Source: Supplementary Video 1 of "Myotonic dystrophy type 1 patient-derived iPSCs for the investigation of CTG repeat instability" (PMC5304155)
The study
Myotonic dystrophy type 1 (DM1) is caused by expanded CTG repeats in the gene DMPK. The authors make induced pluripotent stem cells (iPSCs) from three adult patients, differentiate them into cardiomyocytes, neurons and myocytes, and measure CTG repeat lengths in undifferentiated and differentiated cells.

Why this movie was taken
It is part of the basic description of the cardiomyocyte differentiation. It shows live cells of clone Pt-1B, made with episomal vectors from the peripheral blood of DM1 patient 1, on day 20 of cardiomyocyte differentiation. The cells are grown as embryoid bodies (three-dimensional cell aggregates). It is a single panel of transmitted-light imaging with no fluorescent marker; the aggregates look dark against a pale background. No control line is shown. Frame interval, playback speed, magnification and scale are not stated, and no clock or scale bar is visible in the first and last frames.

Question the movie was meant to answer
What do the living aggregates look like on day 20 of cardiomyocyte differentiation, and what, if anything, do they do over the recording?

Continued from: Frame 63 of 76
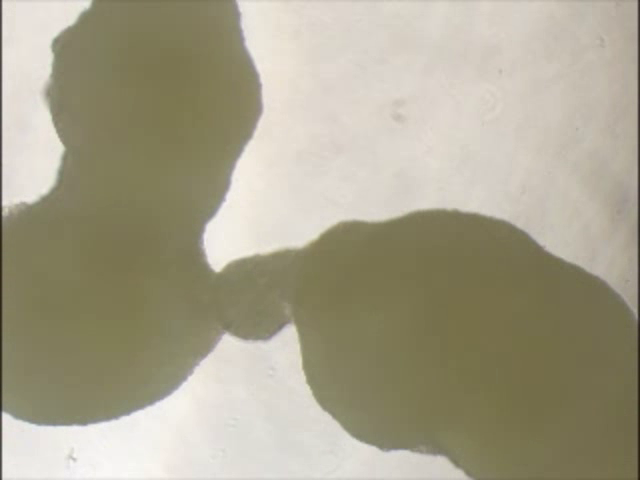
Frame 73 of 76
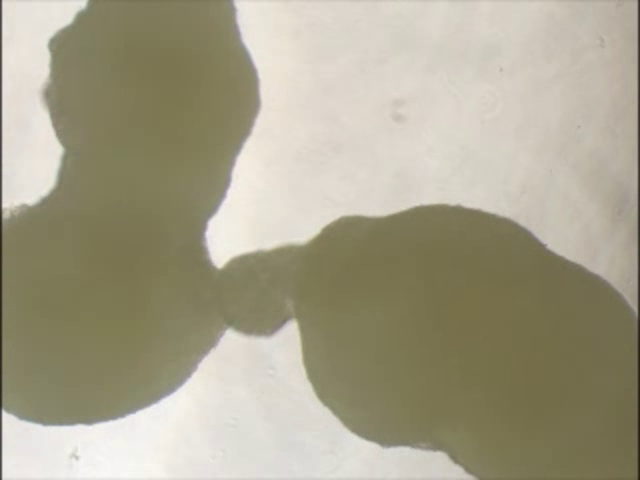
The embryoid bodies settle, rest and then begin a fourth beat, as expected if a dominant pacemaker region of cardiomyocytes fires regularly. The large mass makes a last small rise and then holds, with the nodule and waisted body also nearly still, which fits low cytosolic calcium and little active tension. In the final sampled step the far lobe swings away from its neighbour, the waist margin and nodule shift toward the large mass, and the mass and nodule lift slightly, while most background specks stay fixed.

This onset has now appeared four times, 22 to 24 frames apart. Each beat starts from nearly the same shape but not the same place: the joined bodies rest slightly further toward the far lobe's end after every beat, each shift about a sixth of the mass's drop. Spontaneous firing coupled to sarcomere shortening is now much the best explanation for the beats, and the stepwise shift probably arises because the loose tissue slips or rolls on the dish without fully returning. No calcium or voltage signal confirms this.

Three similar intervals suggest a steady rhythm over this short recording, but they give no beat rate and cannot reveal whether the DM1 repeat alters pacing or conduction. The mass's lift with the lobe could still be a passive push through the nodule.

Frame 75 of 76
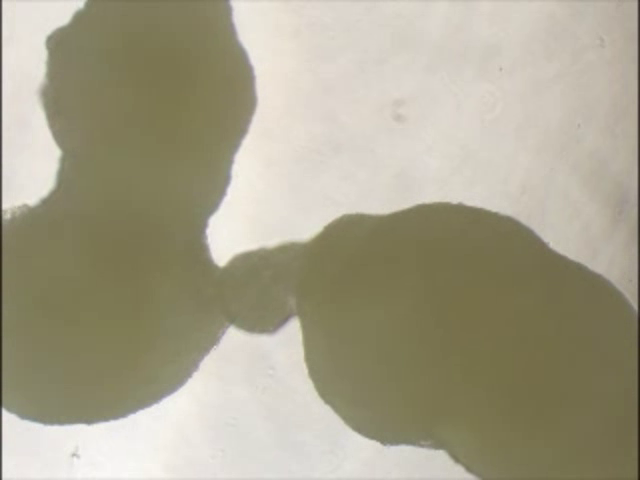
The waisted embryoid body is continuing the contraction that began its fourth beat, with cardiomyocytes probably still shortening in or near it. After one unchanged image, its far lobe swings further from its neighbour at nearly constant width, so the lobe is being carried by bending or tilting of the body, while most background specks stay fixed. The nodule and its attachments rise and shift slightly toward the large mass, whose upper and lower margins both lift by a similar small amount, so the mass is carried with little change of shape.

The mass has not yet dropped, as expected two frames into a beat, since its earlier falls came about four frames after the lobe's onset. Its small bodily lift, in step with the nodule, fits a passive push, though simultaneous contraction would look alike. With one frame left, the movie supports repeated, mechanically linked beating in this patient-derived tissue, but cannot settle electrical coupling or any DM1 effect.

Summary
These embryoid bodies most likely beat because cardiomyocytes fire spontaneously: calcium rises, sarcomeres shorten, and cell junctions carry the force through the joined tissue. The bodies were almost still in frames 1–3 and moving by frame 5. Later onsets appeared at frames 29, 51 and 73, so beats were 22 to 24 frames apart, each after a mechanical rest. Every image is shown twice, so finer timing is not available. In each beat the far lobe of the waisted body swung away from its neighbour while the nodule and large mass lifted slightly. In the three completed beats the mass then dropped well past its resting position (frames 9–11, 33–35, 55–57), the lobe turned back (by 11, 35 and 59), and the mass rose again (15–19, 37–45, 61–63) before settling. The fourth beat was still in its outward stage at frame 75.

The lobe's return is probably relaxation as calcium is cleared. The mass's drop belongs to the active part of the beat, since it leads away from rest, but outlines report neither calcium nor tension, so its motor is uncertain. Real timing is unknown because the frame interval is not given.

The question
The movie answers the question clearly for appearance and movement, and only partly for mechanism. On day 20 the aggregates are compact, thick and lobed, joined by a thinner nodule (frame 1). They move repeatedly, with rests between movements and the same order each time: compare frame 11 with 35 and 57, and the onsets at 5, 29, 51 and 73. Most background specks stay fixed, so stage drift is unlikely, and rest followed by restart argues against fluid rocking. Spontaneous cardiomyocyte beating is therefore the best explanation. The movie does not show cardiomyocyte identity or proportion, beat rate, electrical coupling, repeat length or any DM1 effect, since it has no marker, time scale or control.

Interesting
First, the large mass moves in two directions per beat. It lifts a little from rest (compare frames 25 and 29), then falls about five times further below rest (frame 35) while becoming about 3% shallower. Simple elastic return should stop near rest, so a second, later force probably acts, either its own contraction or a delayed pull. I am moderately sure. Calcium imaging of both bodies, then cutting the nodule, would test this.

Second, the fall follows the lobe's onset by about four frames in all three completed beats. This could be slow conduction, mechanical lag or uneven contraction. The order is well supported, the cause is not. Slow conduction has been measured in cardiomyocyte monolayers from one DM1 patient with cardiac disease but not from an asymptomatic one (PMC7844414), which this movie cannot test. Fast voltage imaging, with gap-junction or myosin blockers, and repeat-corrected controls could separate the causes.

Third, the whole chain comes to rest a little further toward the far lobe's end after each beat (compare the rests at frames 3, 25, 49 and 71), by about a sixth of the mass's drop, while most background specks stay put. The displacement is well supported. Incomplete return by friction or rolling on the dish is a guess; fixing the aggregates down or stopping the beat with a myosin blocker would test it.

Fourth, the nodule is carried along at nearly constant thickness and moves less than the mass's upper edge. It may be a mostly passive, non-muscle link. This is a guess; troponin T and connexin 43 staining, with local calcium imaging, would test it.

